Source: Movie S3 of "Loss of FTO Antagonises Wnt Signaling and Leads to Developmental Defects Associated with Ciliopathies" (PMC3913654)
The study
The authors reduce the FTO protein in zebrafish embryos by injecting antisense morpholinos against fto, and also use Fto knockout mice and cultured cells. They test what FTO does in development, in Wnt signalling, and in the structure and function of cilia in several tissues.

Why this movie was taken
It is the control half of a pair, to be compared with a film of the same region in fto morphants. It shows the olfactory pit of a living control zebrafish embryo (not given the fto morpholino; controls elsewhere in the paper are uninjected) at 48 hours post-fertilisation. The image is a single greyscale panel that looks like transmitted light; no fluorescent marker is mentioned. No clock, scale bar or label is seen in the first and last frames, and the paper gives no frame rate, magnification or imaging method for it. The file has 3116 frames.

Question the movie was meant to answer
What motion, if any, do the cilia of the olfactory pit show in a control embryo at this stage, as a reference for embryos with reduced FTO?

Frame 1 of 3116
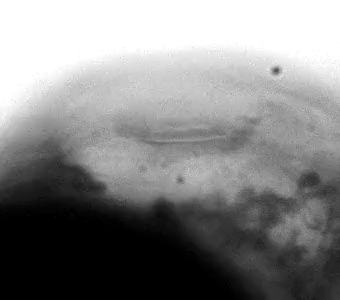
The olfactory pit of this 48-hour embryo is a shallow cup of epithelium, open to the water, in which sensory neurons send dendrites to the surface. From other work in zebrafish, those neurons carry sensory cilia that hold odorant receptors, while multiciliated cells, concentrated toward the rim, bear motile cilia. Dynein motors slide the doublet microtubules in each motile cilium and bend it; many beating together draw water through the pit, so odours reach the receptors faster than diffusion alone would bring them. Multiciliated cells are only beginning to mature at about this age, so beating may be sparse or still uneven.

Here the pit probably appears side-on as the elongated, dark-edged recess near the head surface, with a thin refractile line marking an epithelial surface along it. The dense tissue deeper in the head is probably the pigmented eye. Contrast comes from absorption and refraction, and no single cilium can be resolved with confidence, so one still frame cannot say whether any are beating. This embryo has normal FTO, so any motion along the recess in later frames sets the reference for asking whether losing FTO impairs how cilia are built or how they move.

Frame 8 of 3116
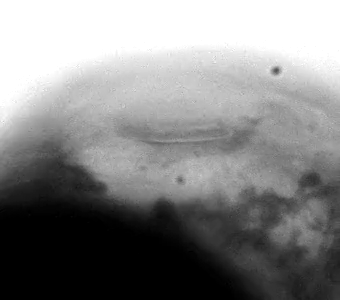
The embryo moves slightly as one piece over this interval: the pit, the pigmented tissue beneath it and the rounded dark bodies beside it all shift together by just under one per cent of the pit's length and keep their outlines. Heartbeat or a muscle twitch could rock the head this way, but so could vibration of the dish, and the movie does not separate them. Movement shared by the whole head therefore has to be set aside before anything in the recess is credited to cilia.

Along the pit's surface, the fine refractile lines look slightly different toward one end. Cilia changing posture could do this, but one pair of views, with the head moving as well, does not show beating. Motile cilia in the noses of older zebrafish larvae beat at about 20 to 25 cycles per second [PMC8393663, PMC7952648]. So short an interval, at an unknown frame rate, is too coarsely sampled to follow a stroke.

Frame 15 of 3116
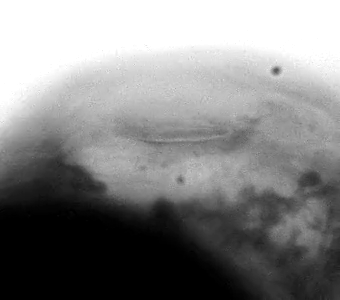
The head sways back as a unit, by roughly half a per cent of the pit's length, and no ciliary stroke can be made out. The bright line along the recess keeps its shape and travels with the surrounding tissue. That fits part of the tissue, probably the apical surface of the epithelium or the edge of the pit, better than a beating cilium, which would sweep away from one position within a fraction of a second.

The fainter lines just above it, within the recess, again look slightly different, and this is where cilia projecting into the lumen would lie. Sway of the head could account for some of this change, so it remains only a hint of ciliary motion. If motile cilia cause it, the differences should keep returning in this narrow strip and be larger than those in the tissue on either side.

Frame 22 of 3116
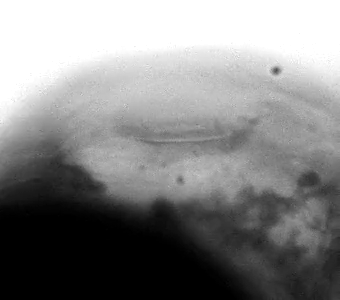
The cilia near one end of the pit have probably changed posture, the strongest hint of ciliary movement so far. The faint lines running along the recess above the bright boundary persist early in this interval. By its end they have mostly faded, and a short, dark, upright projection stands in the lumen near that end. A tuft of motile cilia swung to a new phase by its dynein motors would look like this, and a position toward the rim fits where multiciliated cells concentrate in older larvae. A single olfactory rod cell is another possibility: its actin-rich projection, several micrometres long, is regularly present in zebrafish pits from about 46 hours and can oscillate [PMC7952648].

The bright boundary keeps its form, which still suits an epithelial surface. The whole head has swayed again by about half a per cent of the pit's length, so a small change in focus or tilt could also have brought a different structure into view. One changed posture gives neither a beat rate nor a direction; repeated return of this projection would.

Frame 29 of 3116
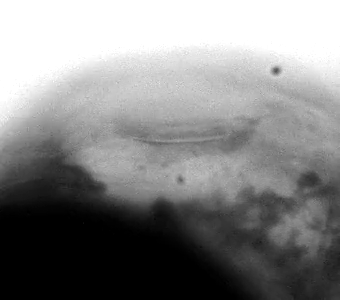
The upright projection near one end of the pit is gone and the faint lines running along the lumen are back, so whatever changed was reversible. In between, a similar dark projection stands briefly near the opposite end. Motile cilia would do this: dynein-driven bending raises a tuft during one part of the stroke and lays it closer to the surface in another, without lasting change to the cell beneath.

The tissue remains close to the position to which it had just swayed, so displacement of the embryo is a weaker explanation for the projection than before. A brief focus or compression change is still possible, because fine texture in the surrounding tissue also looks softer now. One appearance at each end is consistent with beating but does not establish it. The interval also gives no rate: a cilium beating tens of times per second could have completed many unseen strokes between views.

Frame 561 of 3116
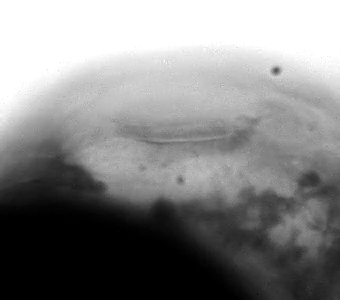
Activity in the lumen now recurs and is stronger than in the tissue around it, so motile cilia are probably beating. The faint lines above the boundary sharpen into separate streaks, then merge into a smoother dark band, again and again. From view to view the lumen changes about twice as much as the tissue on either side, and the excess remains when movement of the head is allowed for. Part of the change is rhythmic, returning about every 13 to 15 file frames. If the cilia beat faster than the views are sampled, this would be only an apparent rhythm.

Upright projections also appear once more near each end of the pit early on, but not at regular times, so a swung tuft remains plausible without giving a stroke.

The head sways as one piece during roughly the first quarter of this interval, by up to a little over one per cent of the pit's length and with a slower rhythm than the lumen's. It then becomes much steadier while the lumen stays active, so the sway does not cause the streaks. The epithelium shows no swelling or lasting change of form.

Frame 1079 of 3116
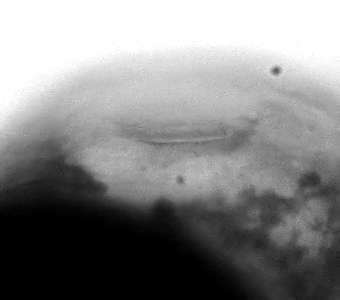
The control pit keeps up the same activity over this longer interval. Inside the lumen, the faint streaks still shift between views, opening into pale arcs partway up the recess and then blending back into a darker band. The lumen changes more than twice as much as nearby tissue, and the same rapid rhythm continues there and not in that tissue, which strengthens the case for motile cilia. The streaks run along much of the pit, probably too far for one cilium, so they may be the combined outline of many cilia caught at different phases, or a pit edge seen faintly through them.

The boundary, the recess and the pigmented tissue beneath keep their outlines. The head is steadier than at the start, though a slight shared sway returns toward the end, so the lumen's activity does not depend on the embryo moving.

If these cilia are beating, dynein must be using ATP continuously to sustain it. No drifting particle reveals whether they drive flow, and sparse sampling still hides the true beat rate and direction.

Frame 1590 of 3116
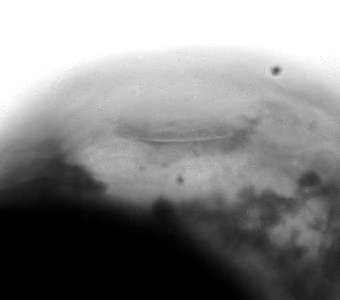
The pit's cilia probably continue beating while the whole head rocks. Pale streaks above the bright boundary stand out, blend into an almost even dark band, then reappear more faintly, and the lumen still changes about twice as much as the tissue around it once the head's movement is allowed for. Focus or compression would soften nearby tissue too, so neither readily explains this local excess.

The boundary ripples slightly in step with the pigmented tissue below it. In bouts, most strongly in the last third of this interval, the pit and the surrounding head sway together by up to about one and a half per cent of the pit's length. The line is therefore being carried by the head, and its ripple is not evidence for cilia lying along the epithelium. A pulse from the heart, weak muscle twitches or vibration of the dish could each produce such sway.

Ciliary activity has neither stopped nor spread outside the recess, but sparse sampling cannot show whether the true beat rate has changed.

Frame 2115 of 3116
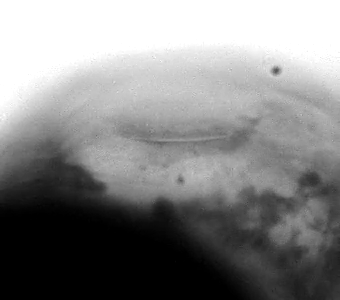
The lumen's activity is at its most regular here, as expected if motile cilia are beating steadily. Short pale streaks stand out partway between the boundary and the recess's outer edge, change length and sharpness, and give way to the smoother dark band seen now, returning about every 14 to 15 file frames. At this rhythm the lumen fluctuates about ten times as strongly, in power, as the tissue beside it. Sustained dynein activity would explain this, though the streaks never trace a complete stroke and the rhythm may be slower than the real beat because of sampling.

The head's sway dies down in the first part of the interval and the embryo then holds much steadier, while the lumen continues unchanged. This separates the two movements and argues against the sway as the source of the streaks. The latest fading is weak evidence by itself, because fine texture beside the pit softens too.

The boundary settles with the rest of the head, so it still reads best as an epithelial edge. As a control reference, this supports localised motion, very probably ciliary, without giving a true beat rate, direction or evidence of flow.

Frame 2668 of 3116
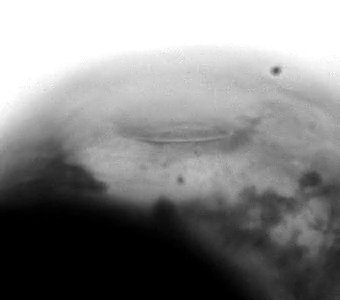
The pit's cilia probably keep beating at the same level, although the head has begun to rock again. Within the lumen, the smooth band of the last note has given way to pale streaks, with a faint arc near the recess's outer edge that varies in clarity from view to view. The lumen still changes more than twice as much as the tissue outside the pit, and its rapid rhythm persists, so ciliary activity has not run down and dynein is probably still cycling.

In the second half of the interval the boundary, the pigmented tissue and the rounded dark bodies sway together by up to about one per cent of the pit's length, and they finish displaced by a fraction of that. This shared movement accounts for most of the boundary's slight rippling, so cilia lying against the surface are not needed to explain it. The tissues keep their outlines, and the nose has not remodelled.

Single cilia are still unresolved, so coordination between cells cannot be judged.

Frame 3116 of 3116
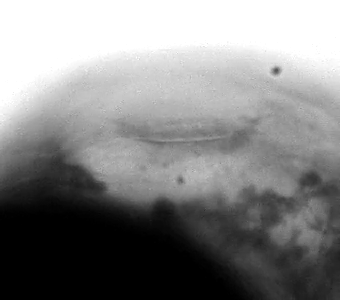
The control pit ends the movie with its lumen as active as at the start, so its motile cilia have very probably beaten throughout. The pale streaks blend into a nearly even dark band, then return as short, wavy arcs toward the recess's outer edge, and a faint arc remains now. The lumen changes about two and a half times as much as the tissue around it. The head sways little in this last stretch, so rocking of the embryo cannot account for the excess; motile cilia driven by dynein remain the likeliest source.

The embryo has drifted by somewhat under one per cent of the pit's length since the first frames, too little to alter the view, and the epithelium has kept its form. The streaks change form without travelling steadily along the pit, so I see no metachronal wave, the staggered beating of neighbouring cilia. In the noses of 4-day larvae such waves are present but shift over time [PMC9940908]. Immature or sparse cilia could lack one, but undersampling could hide it equally well. As a reference for embryos with reduced FTO, this control therefore offers localised, sustained and very probably ciliary motion, but no true beat rate, direction or flow.

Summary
The olfactory pit is an open epithelial cup. From other work, its neurons sense odorants through cilia, while multiciliated cells nearer the rim bear dynein-driven motile cilia that draw water through it. In this 48-hour control embryo, the lumen stayed active from frame 1 to frame 3116: pale streaks faded and returned, and from view to view the lumen changed about 2.2 times as much as the tissue on either side. Part of this change was rhythmic, returning about every 13 to 15 file frames, and that rhythm was found in the lumen but not in the tissue around it. Such local, sustained activity is best explained by motile cilia continually beating. The epithelium kept its form, but the head did not hold perfectly still. It swayed as one piece by up to about one and a half per cent of the pit's length, mainly in frames 1 to 150, near 1100, in 1380 to 1720 and in 2400 to 2700, and drifted by a little under one per cent overall. The lumen's excess remained when this was allowed for. Upright projections stood briefly at the pit's ends near frames 19, 25, 67 and 73, perhaps swung ciliary tufts or olfactory rods, without a regular return. No frame clock exists, so durations are unknown.

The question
The movie answers it partly. Cilia in the control pit very probably move, rapidly and repeatedly, throughout the recording. The strongest evidence is that both the excess change and the rapid rhythm are confined to the recess in every part of the movie, including stretches when the head is nearly still, such as frames 1800 to 2350. Single cilia and complete strokes are not resolved, and the rhythm may be a slow alias of a faster beat, so the kind of motion, true beat rate, direction, coordination and flow remain unknown. The movie can serve as a reference for whether motion is present and where, but it says nothing by itself about FTO without the morphant film.

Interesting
1. The epithelial boundary ripples near frames 1100, 1550 and 2500 together with the pigmented tissue below, so this ripple is the whole head swaying, not cilia on the surface. The cause of the sway could be the heart's pulse, weak muscle twitches or vibration. Confidence is high that it is shared and low for its cause; filming the heart at the same time, or an anaesthetised embryo, would help decide.

2. The activity reaches most of the way across the recess, not just the epithelial surface, and is strongest over the middle and one end of the pit, so cilia may sweep much of the lumen or project from the opposite wall or rim. Confidence is moderate for the extent and low for the source, since oscillating olfactory rods could contribute. Acetylated tubulin and actin staining with confocal sections would show what projects from where.

3. The activity shows no lasting pause, even when the head is quiet, suggesting that beating needs no episodic trigger at this age. Confidence is moderate, since short pauses could be missed. Imaging at several hundred frames per second with tracer beads, in controls and in embryos lacking axonemal dynein, would give the true beat rate and test whether it drives flow.

